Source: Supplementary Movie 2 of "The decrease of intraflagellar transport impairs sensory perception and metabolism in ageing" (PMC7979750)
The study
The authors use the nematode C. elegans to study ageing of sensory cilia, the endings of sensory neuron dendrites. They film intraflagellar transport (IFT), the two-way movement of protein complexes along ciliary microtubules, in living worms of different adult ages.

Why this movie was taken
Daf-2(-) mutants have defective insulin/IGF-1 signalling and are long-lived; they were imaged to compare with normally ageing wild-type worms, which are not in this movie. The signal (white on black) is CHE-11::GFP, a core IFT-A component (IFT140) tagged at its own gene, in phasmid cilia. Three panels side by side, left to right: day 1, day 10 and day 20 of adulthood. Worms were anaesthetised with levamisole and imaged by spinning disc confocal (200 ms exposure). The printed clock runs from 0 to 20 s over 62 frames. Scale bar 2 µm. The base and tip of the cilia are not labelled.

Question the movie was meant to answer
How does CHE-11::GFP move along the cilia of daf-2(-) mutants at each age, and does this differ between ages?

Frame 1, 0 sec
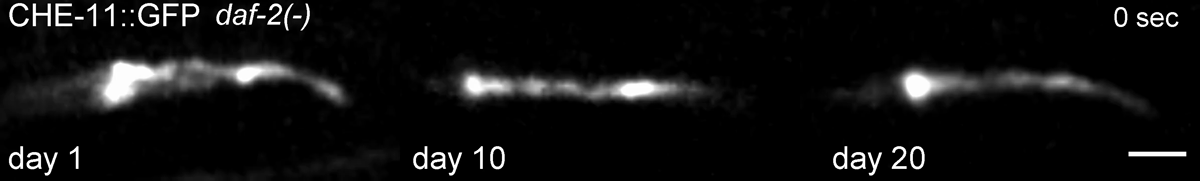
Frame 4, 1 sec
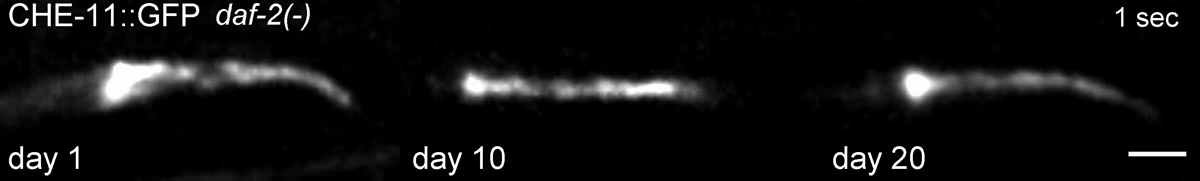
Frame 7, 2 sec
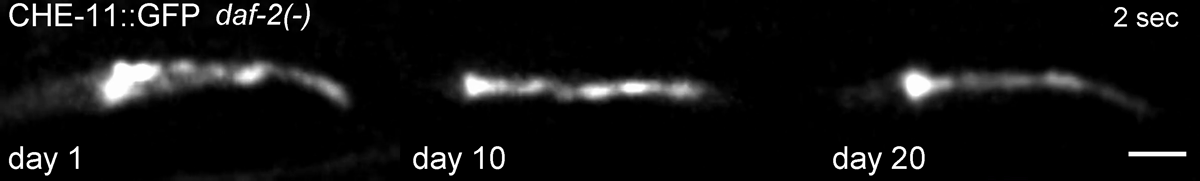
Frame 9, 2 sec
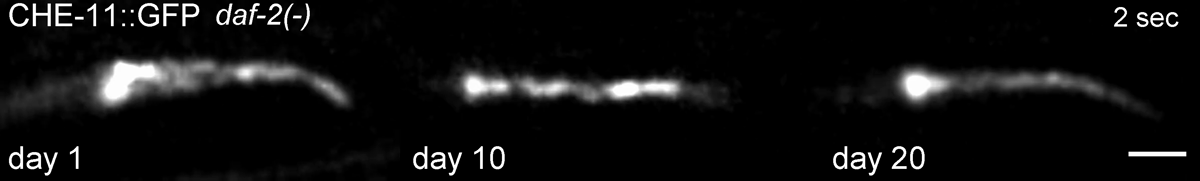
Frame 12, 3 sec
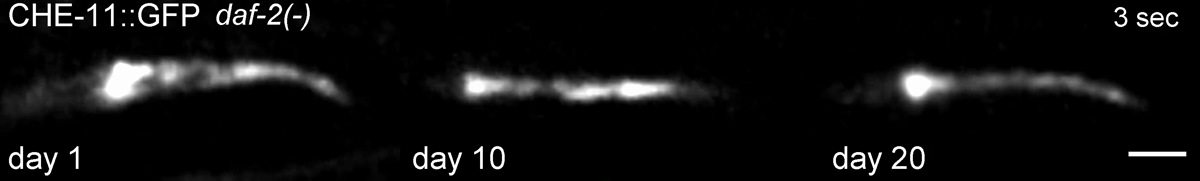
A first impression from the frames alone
Transport at day 20 loses its acceleration, while the slow start near the base is spared. Notes and frames: trains set out at about 0.65-0.7 µm/s at every age. They reach about 1.0-1.2 µm/s beyond 2 µm at days 1 and 10, but stay near 0.75-0.85 µm/s at day 20. The clearest day 20 train crosses from about 2 to 7 µm between about 12 and 19 s. Established: kinesin-II is slower than OSM-3, and the two share the proximal shaft before OSM-3 dominates. Inference: in this long-lived mutant, age affects the handover to OSM-3 or OSM-3's own speed rather than loading or kinesin-II. A whole-cilium average speed would hide such a position-specific defect. Altered tubulin modification or cooler, sicker worms are alternatives. There is only one cilium per age.

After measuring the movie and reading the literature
One old worm's slow cilium, not an age effect
In the single 20-day-old long-lived worm shown, cargo moves about 25-30% slower along the outer cilium, but it still speeds up after leaving the base, and the paper's own position-by-position speed plot for its sampled worms shows no such slowing with age.

The tests this claim needs, many day 20 cilia and labelled motors, cannot be run on this movie, which shows one panel per age. The first of them is already in the paper and came out against the claim.

In sensory cilia, trains leave the base slowly on kinesin-II and accelerate as OSM-3 takes over (PMC11043347). The reader proposed that in very old daf-2 worms this acceleration is lost while the slow start is spared.

One part holds in the cilium shown. Beyond 3 µm, day 20 trains run at about 0.85 µm/s, against 1.21 at day 1 and 1.13 at day 10. By single trains, 4 of 4 at day 20 run at 1.0 µm/s or less, while 7 of 8 at day 1 exceed 1.1.

The acceleration is not lost: pooled speeds rise 1.7-fold along the day 20 cilium, against 1.8-fold at younger ages. Wild-type day 10 in Movie 1 shows what near-absent acceleration looks like, 0.35 to 0.42 µm/s.

Whether the start is spared is less certain than I first wrote. The pooled measure, checked on synthetic trains, gives 0.51 µm/s against 0.66 and 0.62, with no excess of distal over proximal slowing (0.97, 0.85-1.14). Return transport, driven by dynein, is slower too (1.16 against 1.52 and 1.70). But ridge tracking of five or six trains per age found equal starts, 0.70 against 0.68 and 0.72, with a weaker speed-up at day 20; one of those values is an artefact. Single-train fits near the base were undecided (p about 0.3), and moving the base by 0.4 µm removes the difference. I put general slowing in this cilium at about 65%.

The claim about ageing fails regardless. The paper measured speed every 0.5 µm. In Supp. Fig. 2b, CHE-11::GFP at day 20 lies on day 1 from the base to 7 µm, marked ns: the reader's own refuting result. OSM-3::GFP is faster at day 20 than at day 1. OSM-6::GFP is slower at day 20, but at every position and both ways. Supp. Fig. 3 covers daf-2 only at day 10. The reader's pattern is plotted for wild-type day 10 (Fig. 1e).

So the panel is most likely a slow individual, slower than the average it illustrates; its kymograph in Supp. Fig. 2a looks, by eye, like the same recording. Why it is slow is untested. Individual spread is documented for aged wild type, not for daf-2. A different frame interval, temperature or anaesthetic response remains possible.

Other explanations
1. OSM-3 or handover failure with age in daf-2 as a group (the reader's reading): about 3%. For: distal slowing in this cilium. Against: population CHE-11 curve unchanged at day 20; OSM-3::GFP in daf-2 is faster at D20 than D1.
2. Position-specific slowing in this individual only: about 25%. For: ridge tracking, base-origin uncertainty. Against: pooled interaction about 1; slower dynein-driven return. In a synthetic test the single-train proximal estimator read 0.63 +/- 0.08 for general slowing and 0.86 +/- 0.19 for start-spared; day 20 reads 0.60, weakly favouring general slowing.
3. Cool, sick or more strongly anaesthetised worm: one possible cause of the slow individual; ages were imaged the same day at room temperature; no per-worm record.
4. Playback artefact (a different frame interval in this panel): about 5%. For: one factor of 0.7-0.8 fits both directions. Cannot be excluded from the movie.
5. Foreshortening or scale error: under 3%; visible cilium length matches day 1.
6. Low signal biasing the pooled estimator: tested and not seen.

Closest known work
Nearest: PMC7979750 (source, opened). Same: CHE-11::GFP speed by position in daf-2 at days 1, 10 and 20; its curve contradicts the claim. Its wild-type day 10 curve shows the claimed shape. Left as new: only that the example cilium for day 20 is slower than the plotted average, which is not a biological finding.
PMC11043347 (opened, passages): kinesin-II carries trains through the transition zone and is gradually replaced by faster OSM-3. Explains the normal acceleration; no ageing or daf-2.
PMC7018031 (opened, passages): in vitro kinesin-II crowding; no ageing.
PMC5131903 (search opening only): cilia structure in aged IFT mutants; not position-resolved speed.
Searches 19, 20, 21, 29 gave no other paper on position-resolved IFT in aged daf-2.

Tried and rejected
First centreline script failed. First Radon grid capped at 2.5 µm/s gave stepped values and unusable retrograde speeds, replaced in checks. Ridge tracker includes one edge artefact (4.39 µm/s) and was not synthetically validated; reported because it disagrees with the pooled proximal result. Single-train line fits are noisy near the base: synthetic proximal bias +0.07 to +0.17 µm/s. Two cilia may overlap in each panel. Identity of the movie cilium with the Supp. Fig. 2a kymograph is by eye only. Not runnable here: many day 20 cilia, two-colour motors, kinesin-II mutant.

